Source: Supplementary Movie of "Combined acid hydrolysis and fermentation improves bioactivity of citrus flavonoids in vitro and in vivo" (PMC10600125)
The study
The authors treat a citrus fruit extract with citric acid, with fermentation by the bacterium Lactiplantibacillus plantarum, or with both, to remove sugar groups from its flavonoids. They then test the extracts on cultured cells and fruit flies.

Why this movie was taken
It is a scratch assay on confluent IPEC-J2 cells (pig intestinal epithelium). Extract wells were pre-treated with 1.25% extract for 6 h. A straight scratch was made with a pipette tip, debris was washed off, and 100 µM tBHP, an oxidative stressor, was added with the extract still present. Six labelled panels: top, control (untreated), tBHP + AQE (water extract), tBHP + CAE (acid-treated); bottom, tBHP alone, tBHP + FermAQE (fermented water extract), tBHP + FermCAE (acid-treated, then fermented). Brightfield, no fluorescent marker; the scratch is the pale strip. Imaging was every 15 min for 420 min (7 h) at 37 °C, 2× objective with 1.5× extra magnification. No clock or scale bar is visible.

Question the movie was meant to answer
How do the cell layers and the scratched gap change over time in each condition?

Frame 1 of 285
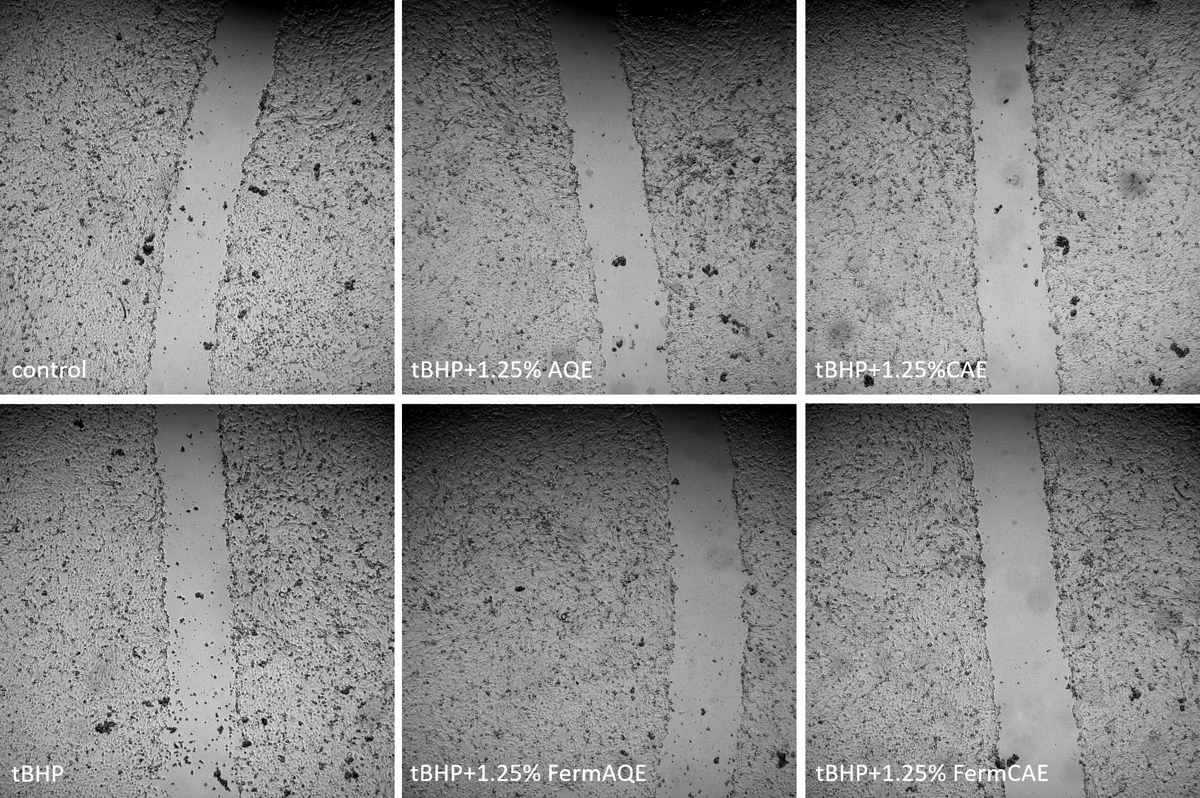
These are sheets of IPEC-J2 cells, a non-transformed line from piglet jejunum (PMC4351986), just after a strip of each was scraped away. An intact gut epithelium repairs such a gap by restitution: cells that lose neighbours on one side extend actin-driven lamellipodia onto the bare surface and pull the cells behind them through cadherin junctions. Over 7 h, closure should depend mainly on migration and spreading, with little from division.

tBHP challenges that machinery. In other cells this membrane-permeable peroxide yields radicals, consumes glutathione, oxidises lipids and harms mitochondria (for example PMC10509277, in heart muscle cells), so it can slow migration or detach and kill cells. The extracts may scavenge radicals or, during the 6 h pre-treatment, induce defences such as Nrf2 targets. Flavonoids stripped of sugars probably enter cells more readily, which the acid and fermented extracts test.

For now all six layers are largely confluent and every gap is open, with no obvious tBHP injury. The sheets are not flawless: a few small bare patches already lie in their lower parts, clearest just behind the lower left margins in the AQE and tBHP-alone wells, probably where the tip tore cells loose or confluence was incomplete. The margins are ragged and lined with dark, rounded cells, as expected from tearing, and no advancing front is resolved at this magnification. Scattered dark bodies, probably loose cells and clumps, remain on the sheets and in the gaps, notably in the tBHP-alone well. Starting widths differ somewhat, so each gap should be judged against itself.

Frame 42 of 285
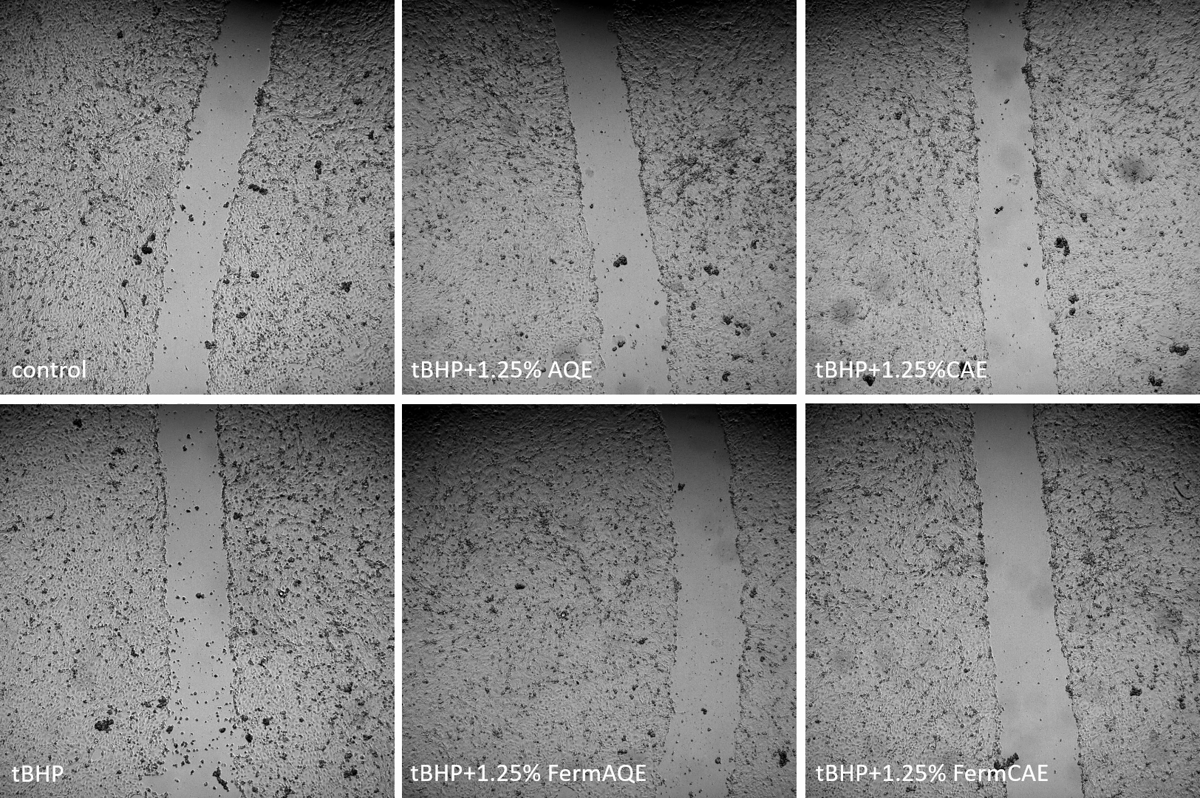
Restitution is under way in every well within the first hour. In the upper field each gap has narrowed by roughly a tenth, the tBHP-alone well included, and by somewhat less in the lower field of most wells. In the AQE well, parts of one margin lose their dark, beaded border and become paler and smoother, as expected if rounded edge cells are flattening onto the bare surface. Lamellipodia probably drive this, though they are too thin to resolve here. The control margins already advance within the first half hour, so edge cells must polarise, rebuild actin and form new adhesions quickly enough that no lag shows at 15-min sampling.

The tBHP-alone sheet remains attached and advances about as far as the control, so 100 µM has neither detached cells nor visibly slowed migration yet. Its cells may still be buffering the peroxide with glutathione, or the injury may need longer to show. Differences between wells are too small to credit any extract with protection yet.

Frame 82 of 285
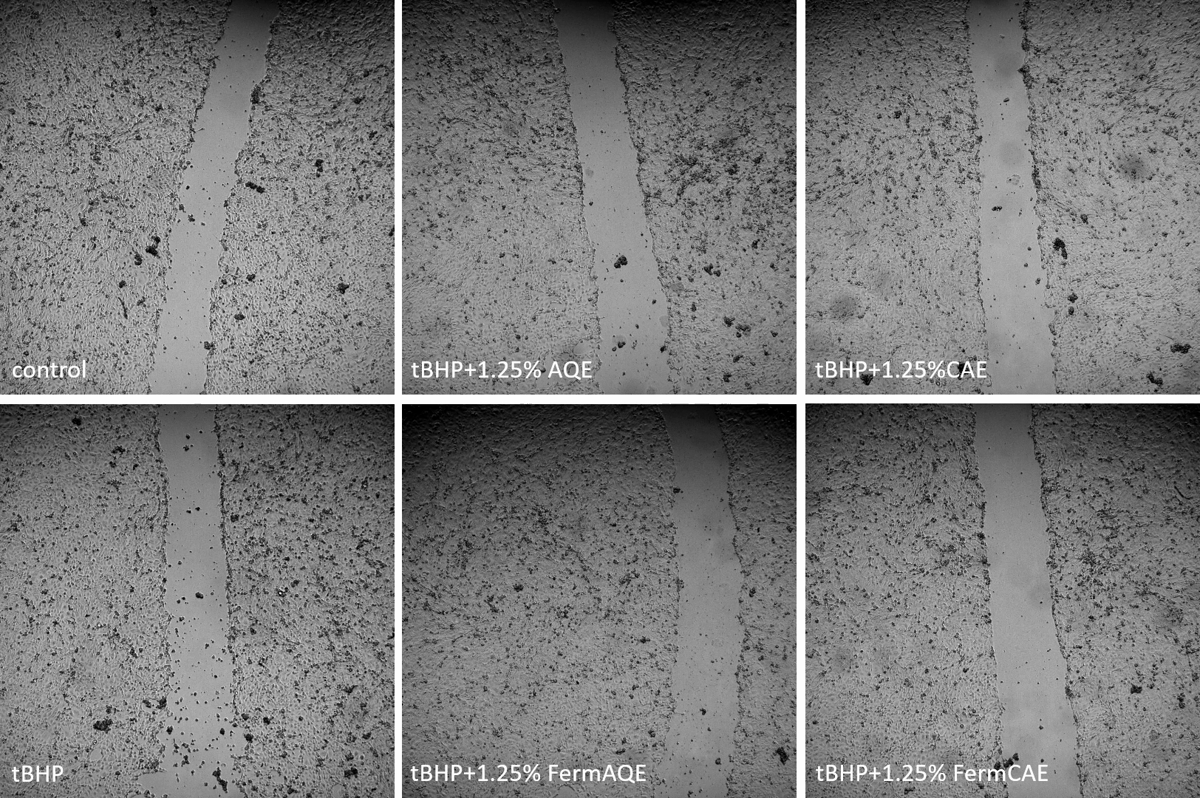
The control sheet continues restitution between about one and two hours: both margins edge into the gap at the same pace as before, so by two hours the upper gap has lost nearly a quarter of its width, while the flanking layers stay dense. Leading cells are therefore probably spreading and crawling while still coupled to their followers, since no new holes open behind them. No cells are seen breaking away to cross the gap alone.

The peroxide-treated sheets now fall behind. All four extract sheets advance by about half to two-thirds as much as the control in the upper field, and the tBHP-alone margins by a little less, with almost no movement at mid-height. Oxidised actin regulators or reduced mitochondrial ATP could slow motility like this, though this movie cannot distinguish them.

The tBHP-alone layer still covers its flanks, but its lower left margin draws back slightly around an existing notch and the first small tear opens beside a clump there, so cohesion may be starting to fail as well. The shifts are only around a cell width or so, too small to rank the extracts.

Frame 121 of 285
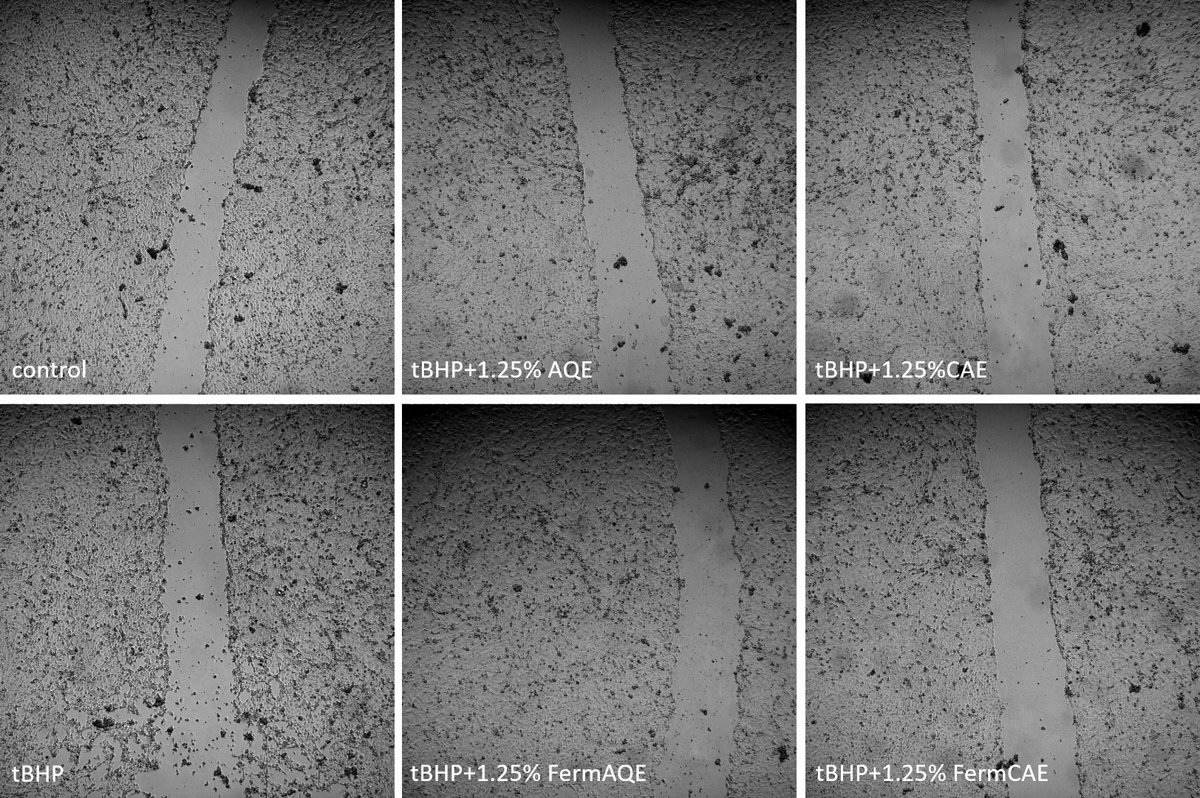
Between about two and two and three-quarter hours, the tBHP-alone sheet begins to fail. In its lower part, on both sides of the gap, the continuous layer opens into pale spaces separated by dark cords and clusters of cells. The change is faint at first and much clearer by the end of the interval, while the upper layer stays largely continuous. Its margins also stop advancing, and the gap starts to widen again from mid-height down. Cells there are probably contracting and losing junctions and attachment to the dish, so neighbours under tension pull apart. A delay of hours fits gradual exhaustion of glutathione, which tBHP depletes progressively in heart muscle cells (PMC10509277), and of ATP, with ensuing calcium rise and actomyosin contraction, but brightfield cannot show this or prove death.

None of the four extract-treated sheets shows comparable breakup, the first visible hint of protection, though their margins advance only marginally. The AQE sheet is the least secure: bare patches behind its lower left margin persist and one is growing. The control sheet stays continuous and keeps narrowing its upper gap, now about two-thirds of its starting width. The extracts may therefore be preserving adhesion more than speeding migration so far; they cannot yet be ranked.

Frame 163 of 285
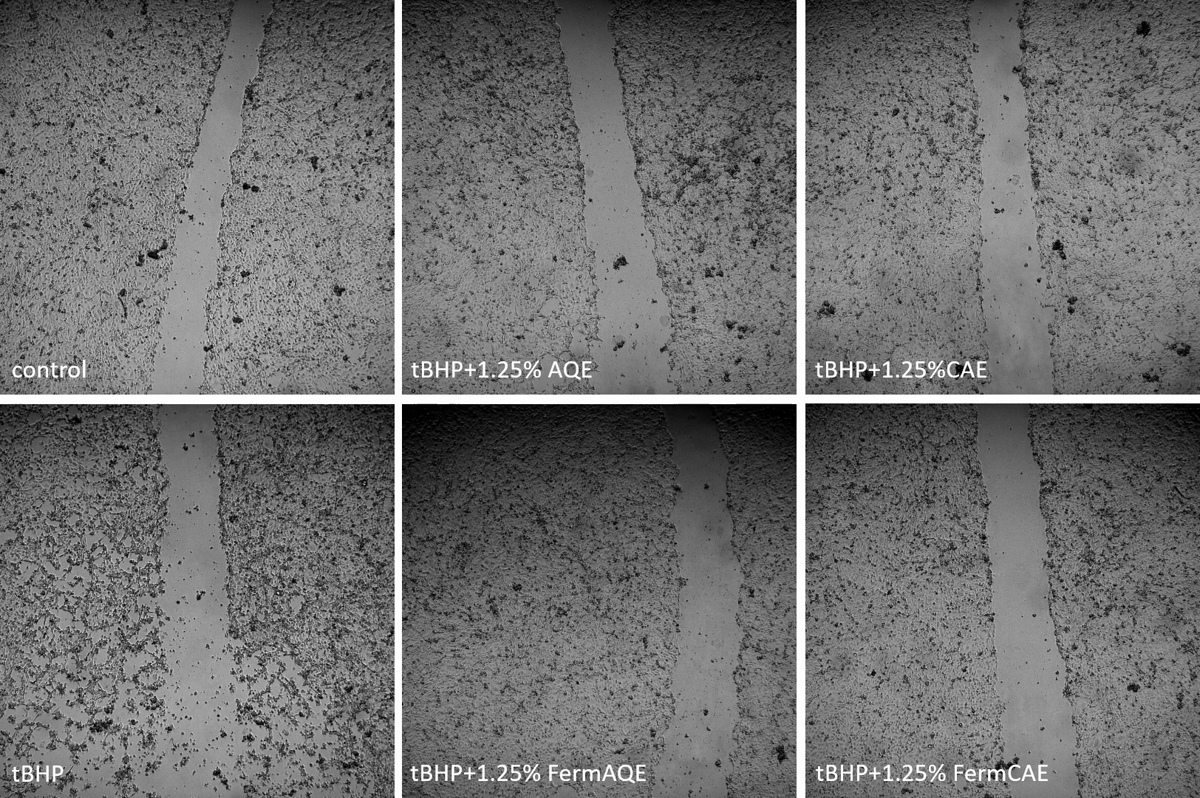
The peroxide-only layer's collapse spreads between about two and three-quarter and four hours. Breakup extends up the sheet from the part that failed first, reaching well into the left flank while the upper right stays more continuous. Cells there draw into dark cords and clumps around bare spaces, so many have contracted and parted from neighbours without all leaving the dish. The directional spread could reflect uneven peroxide exposure or cell density, or injury passing between cells as tension redistributes; this movie cannot separate these. The gap is widening again rather than closing, because the sheet behind its margins is disintegrating.

The control layer continues coherent restitution, and its upper gap is now about half its starting width. The extract sheets advance only slightly. FermAQE and FermCAE stay largely continuous, which supports protected cohesion and attachment, but AQE no longer does: behind its lower left margin several rounded bare spaces have opened or enlarged while edge cells hold on. In CAE, faint thin spots appear in the lower right flank. Even AQE has so far escaped the widespread collapse of tBHP alone, so removing sugars is not visibly required to delay it, but its protection is already leaking.

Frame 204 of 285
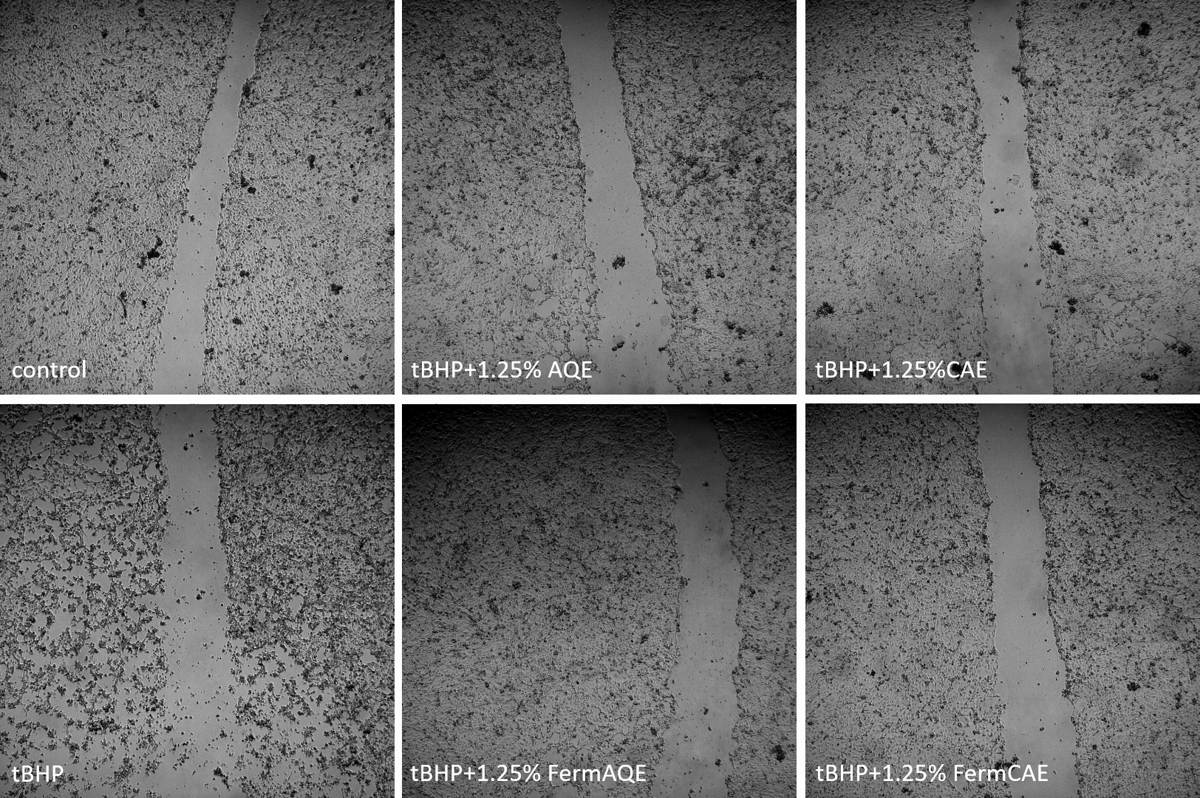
Between about four and five hours, the peroxide-only sheet loses continuity almost throughout. Breakup now reaches the top of the left flank, and small spaces open among darker, clumped cells in the upper right, the last well-preserved region. Many clumps stay attached, so cells have probably contracted and lost junctions before letting go of the dish, and no coherent front is left to close the wound.

Protection looks incomplete in every extract well, though to different degrees. In AQE the bare spaces behind the lower left margin enlarge and multiply. In CAE the thin spots in the lower right flank open into clear cracks. FermAQE begins to open small spaces behind its own lower left margin, and FermCAE a few narrow ones near the lower left edge. These resemble the first stage of the tBHP-alone failure, delayed by an hour or more, so their cells may be nearing the end of their antioxidant reserve. Fermentation therefore does not abolish the failure here, and one field per condition cannot show what sugar removal or bacterial metabolites contribute.

The control sheet narrows its gap further, mainly in the upper half, and stays coherent. Even so, small isolated bare spots have appeared in its lower right flank, so a few such openings can form without peroxide.

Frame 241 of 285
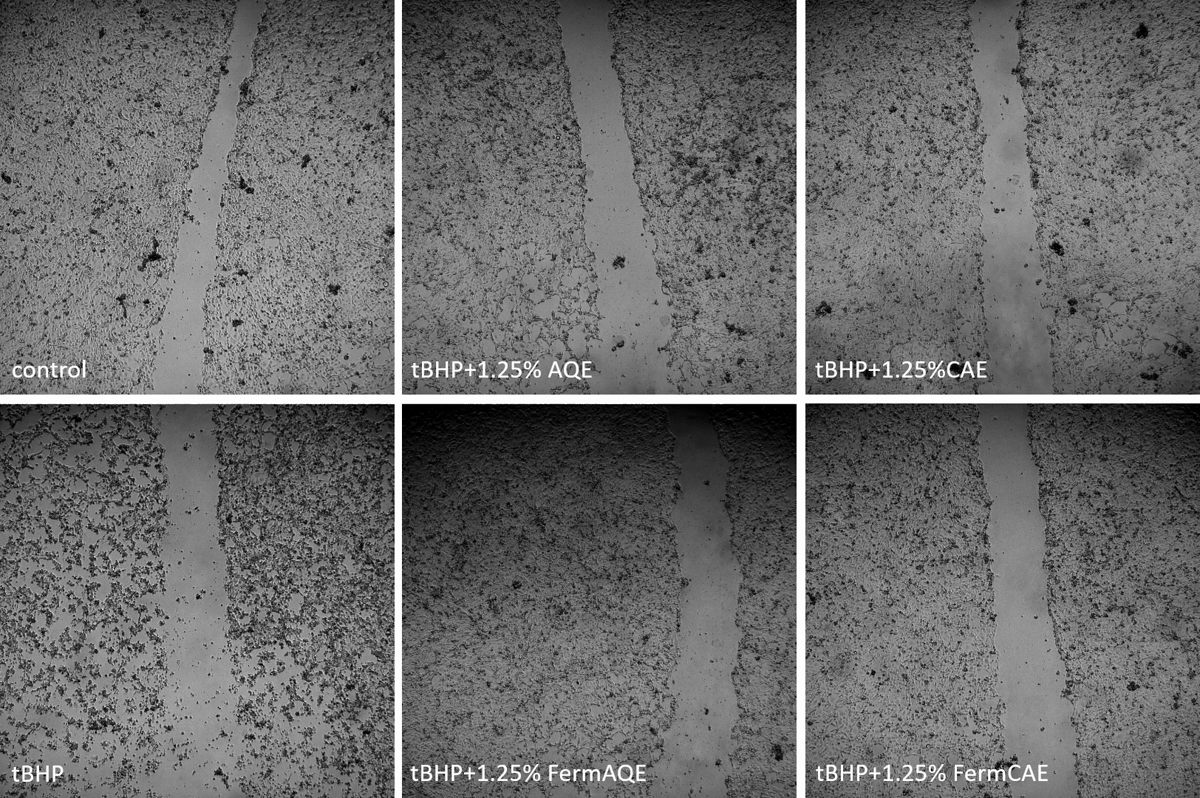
The AQE and CAE sheets lose more cohesion between about five and five and three-quarter hours, so their protection looks like a delay. In AQE, the openings just behind the lower left margin widen and merge into bare spaces crossed by thin cords of cells, while a strand of edge cells stays along the gap. Those cells probably still grip the dish as followers contract and their junctions give way, which would uncouple the front from the sheet that should follow it. In CAE, the lower right cracks lengthen and widen more modestly. Both failures remain local, and most of each layer is still continuous.

FermAQE now fails in the same way: its lower left region opens into many rounded spaces between thin cords, again with edge cells still in place. FermCAE has only scattered small openings near its lower left edge and holds together best. The extract margins barely advance, so attachment that survives has not restored migration. The peroxide-only cells clump further, especially in the upper right, with many still attached.

The control closes further, its upper gap now under a third of its starting width. Its lower right flank also carries a few slowly enlarging bare spots, so culture or imaging conditions may contribute to the smallest openings, but it shows nothing like the netted breakup of AQE or FermAQE.

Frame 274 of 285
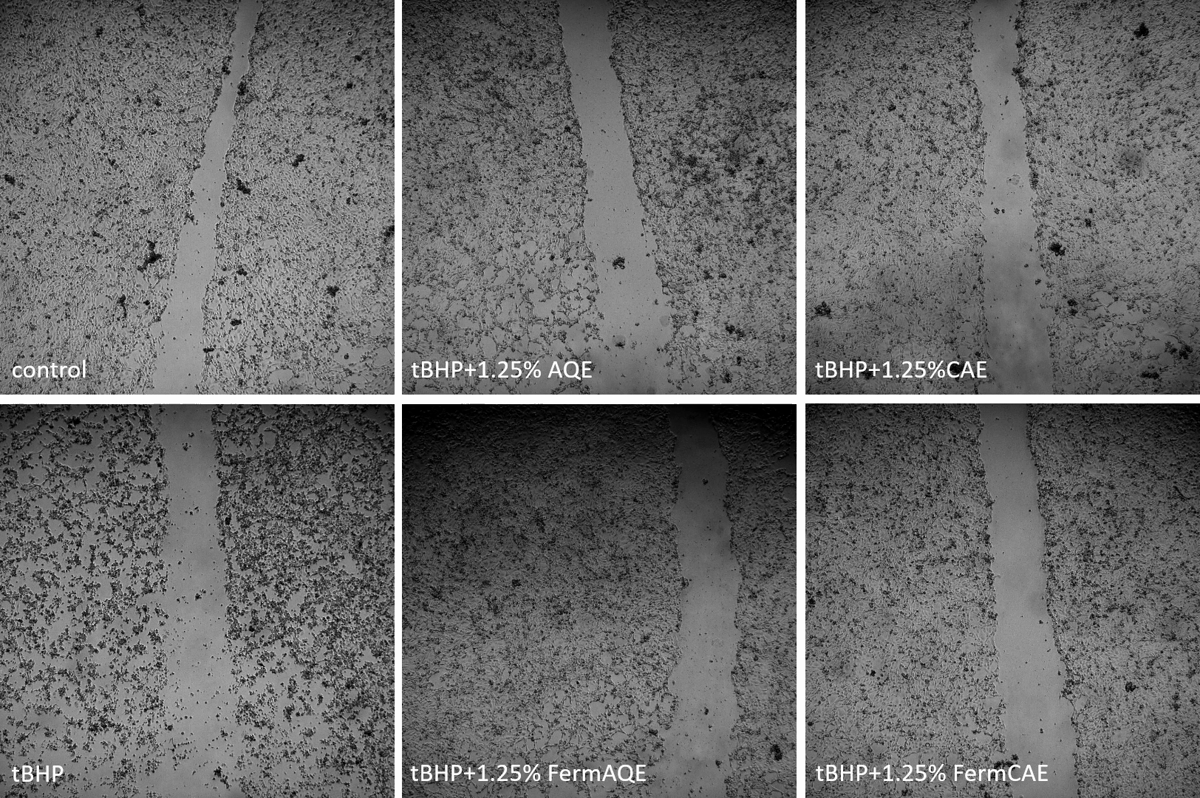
The AQE sheet keeps coming apart between about 5¾ and 6¾ hours. Its breakup spreads from the lower left margin farther back into the flank, where bare spaces multiply between thin cords of cells. Each lost junction probably shifts tension onto stressed neighbours, although cells exhausting their antioxidant reserves at different times would look similar. CAE cells retract more slowly: the lower right openings enlarge only modestly and the opposite flank largely holds.

FermAQE's bare spaces also enlarge and multiply behind its lower left margin, over an area at least as wide as the cracked part of CAE. Fermentation alone therefore delays failure here rather than preventing it. FermCAE remains the most continuous of the peroxide-treated sheets: its small openings stay scattered, little more than those in the control's lower right flank. Its gap barely narrows, so cohesion is still better preserved than motility.

In tBHP alone, the upper right cells separate further into clumps, leaving no intact region. The control sheet stays coherent and closes more, mainly in its upper half, despite the few isolated bare spots lower down.

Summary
These porcine gut epithelial sheets repair a scratch by restitution: edge cells spread and crawl inward, probably with lamellipodia, while junctions keep followers attached. The control does this coherently and without a visible lag. By 6¾ h its gap has shrunk to roughly a fifth of its starting width in the upper field, but only to about 70% in the lower field, so it is not closed.

Under tBHP alone, margins advance as fast as the control for about an hour, then slow. The layer starts to tear at about 2 h and breaks clearly by 2¾ h. Cells contract into cords and clumps, first in the lower field, then across nearly the whole sheet by 5 h, and the gap widens again. This delay probably reflects antioxidant buffering that runs out.

Extract-treated sheets stay cohesive longer. AQE opens local gaps from about 3–4 h and they spread; CAE cracks at 4–5 h; FermAQE starts at about 5 h and is clearly netted with holes by 5¾ h; FermCAE shows only scattered small openings. Upper extract gaps narrow by about a quarter to a third, less than the control.

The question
The control sheet stays coherent and narrows its gap steadily without closing it (frames 1, 82, 163, 274), with only a few small bare spots late in its lower flank. The tBHP-alone sheet first narrows its gap slightly, then disintegrates (frames 121 to 274). All four extracts delay breakup and allow limited narrowing. By eye, late cohesion is best in FermCAE and worst in AQE; FermAQE and CAE cannot be separated (frames 241, 274).

The movie answers the question clearly for control against tBHP alone, and for delayed breakup with the extracts. It answers only partly for ranking them: each condition has one field, starting widths differ, closure among extracts is similar, and small openings also form in the control. It cannot show that sugar removal, rather than other extract changes, causes the difference.

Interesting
First, openings begin in the lower field in every well, even the few in the control, and the control closes fastest at the top. Some bare patches are there from the first frame, as in AQE and tBHP alone, and may seed later tears. Cell density or position in the well may set both resistance and speed. The pattern is fairly sure, the cause is not. Image whole wells, vary seeding density and rotate plates.

Second, the AQE and FermAQE sheets tear behind their margins while a strand of edge cells holds on. Leading cells may have stronger substrate adhesion, or followers may contract more. I am moderately sure of the pattern. Live F-actin, E-cadherin and paxillin imaging, with ROCK or myosin inhibition, would test whether contraction drives tearing.

Third, extract and tBHP-alone gaps narrow about equally for the first two hours, and more than half of the extract wells' narrowing is done by 2¾ h. The extracts may therefore protect adhesion rather than speed migration; motility may fail at lower oxidative stress than adhesion, or the extracts may slow cells themselves. In earlier IPEC-J2 scratch assays, Trolox or ascorbic acid did improve closure after a brief oxidant pulse (PMC4351986). I am unsure. Run extract-only wells and a tBHP dose series with redox, ATP and viability reporters.

